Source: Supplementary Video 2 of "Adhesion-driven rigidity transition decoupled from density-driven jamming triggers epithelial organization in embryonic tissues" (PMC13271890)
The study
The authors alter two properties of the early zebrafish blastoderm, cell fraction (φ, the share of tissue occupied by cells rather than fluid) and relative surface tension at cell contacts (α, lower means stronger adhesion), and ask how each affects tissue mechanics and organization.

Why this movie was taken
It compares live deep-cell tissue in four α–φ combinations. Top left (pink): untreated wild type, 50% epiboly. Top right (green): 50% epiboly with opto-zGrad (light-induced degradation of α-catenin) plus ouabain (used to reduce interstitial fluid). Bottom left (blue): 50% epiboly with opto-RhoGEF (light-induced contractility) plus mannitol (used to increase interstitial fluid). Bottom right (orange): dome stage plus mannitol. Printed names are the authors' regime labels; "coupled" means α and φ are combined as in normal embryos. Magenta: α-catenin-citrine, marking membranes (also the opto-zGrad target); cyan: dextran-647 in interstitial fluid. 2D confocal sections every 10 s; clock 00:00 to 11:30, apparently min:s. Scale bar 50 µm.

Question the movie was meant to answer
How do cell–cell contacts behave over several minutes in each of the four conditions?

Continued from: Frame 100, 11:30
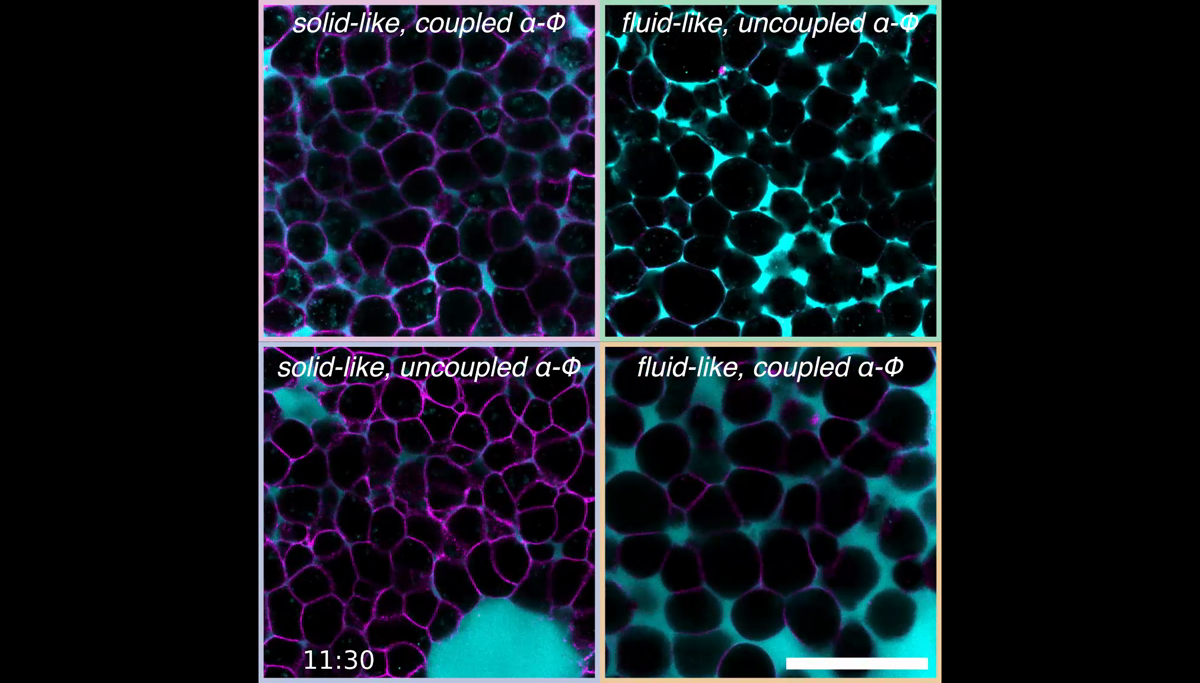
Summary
Cadherins and α-catenin couple deep cells to one another and to cortical actomyosin, while tension at fluid-facing surfaces rounds cells up. The balance (α) governs how widely contacts spread. At 00:00 wild-type and opto-RhoGEF plus mannitol cells already formed polygons with broad α-catenin-lined borders. Most visible neighbourhoods persisted to 11:30, even as cells divided among them (wild type at 04:00–05:00 and 10:00–11:30, opto-RhoGEF at 06:50–07:50) and a round cell filled the large wild-type fluid pocket by about 05:40. Opto-RhoGEF plus mannitol tissue kept most of its in-plane fluid in one lumen-like space. Opto-zGrad plus ouabain cells, with faint α-catenin, stayed rounded and blebbed from the start; fluid gaps between them opened and shut within a minute or two (03:00–05:40, 07:10–08:40) while total fluid in the section hardly changed. Dome-stage cells, in abundant fluid, met at a three-way junction (04:20–05:40); one rounded up and most of its borders filled with fluid by 07:10, after which a cell found other partners (08:10–10:10), while two older contacts lasted all 11:30. Probably, strong adhesion stabilises contacts, whereas weak adhesion lets small cortical forces remodel them. Some changes also reflect movement in depth.

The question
Contacts mostly persist in wild-type and opto-RhoGEF plus mannitol tissue, bending and resizing without broad detachment (compare 00:00, 05:40 and 11:30). Contacts in opto-zGrad plus ouabain tissue are often interrupted by changing gaps despite crowding (03:00, 04:20, 05:40), though some flattened contacts there last for minutes. Dome-stage contacts are mixed: some last throughout, others fill with fluid and are replaced by contacts with different cells (05:40, 07:10, 08:40); no lost contact is clearly remade. In Supplementary Video 3, which highlights one contact per regime, all four survive, but their lengths vary by roughly 6% of the mean in both solid-like tissues, 15% at dome stage and 29% with opto-zGrad plus ouabain. The difference may therefore lie as much in how strongly contacts fluctuate as in whether they last. Persistence follows apparent adhesion better than crowding. The movie answers this partly: single sections cannot give lifetimes, and each condition appears once. Opto-RhoGEF cells remain locally compact because fluid collects beside them, so local φ may not be low; opto-zGrad plus ouabain shows no clearly smaller fluid share than wild type, though display scaling may differ; and the dome comparison also changes stage.

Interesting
1. Fluid in opto-RhoGEF plus mannitol tissue stays concentrated in a lumen-like space, but its share of in-plane fluid falls from about 82% to 75% and its section shrinks by nearly a fifth, while a separate pocket roughly doubles between 01:00 and 07:00. Contractile, adhesive cells may expel added fluid into cavities, or these may pre-exist; fluid may also shift in depth. Imaging volumes from before mannitol and activation, with each treatment alone, would separate these.

2. Knobby profiles in opto-zGrad plus ouabain tissue change within tens of seconds throughout. They could be blebs from poorly anchored cortex, or fragments of stressed or dying cells. Opto-RhoGEF cells bleb mainly where they face the lumen (02:00–02:50, 10:10–10:50), perhaps because adhesion restrains the cortex elsewhere. I am moderately confident of blebbing. Membrane and F-actin markers, a death reporter, and ouabain-only and light-only controls would test it.

3. Wild-type cells contain dextran-channel puncta, some arranged around a nucleus-sized dark area (03:00), that are less evident elsewhere. They could be endocytosed interstitial fluid, implying that uptake helps regulate φ, or yolk autofluorescence; display scaling may differ between panels. Confidence is low. A nuclear marker, uninjected controls, matched gain and endocytosis inhibitors would distinguish these.

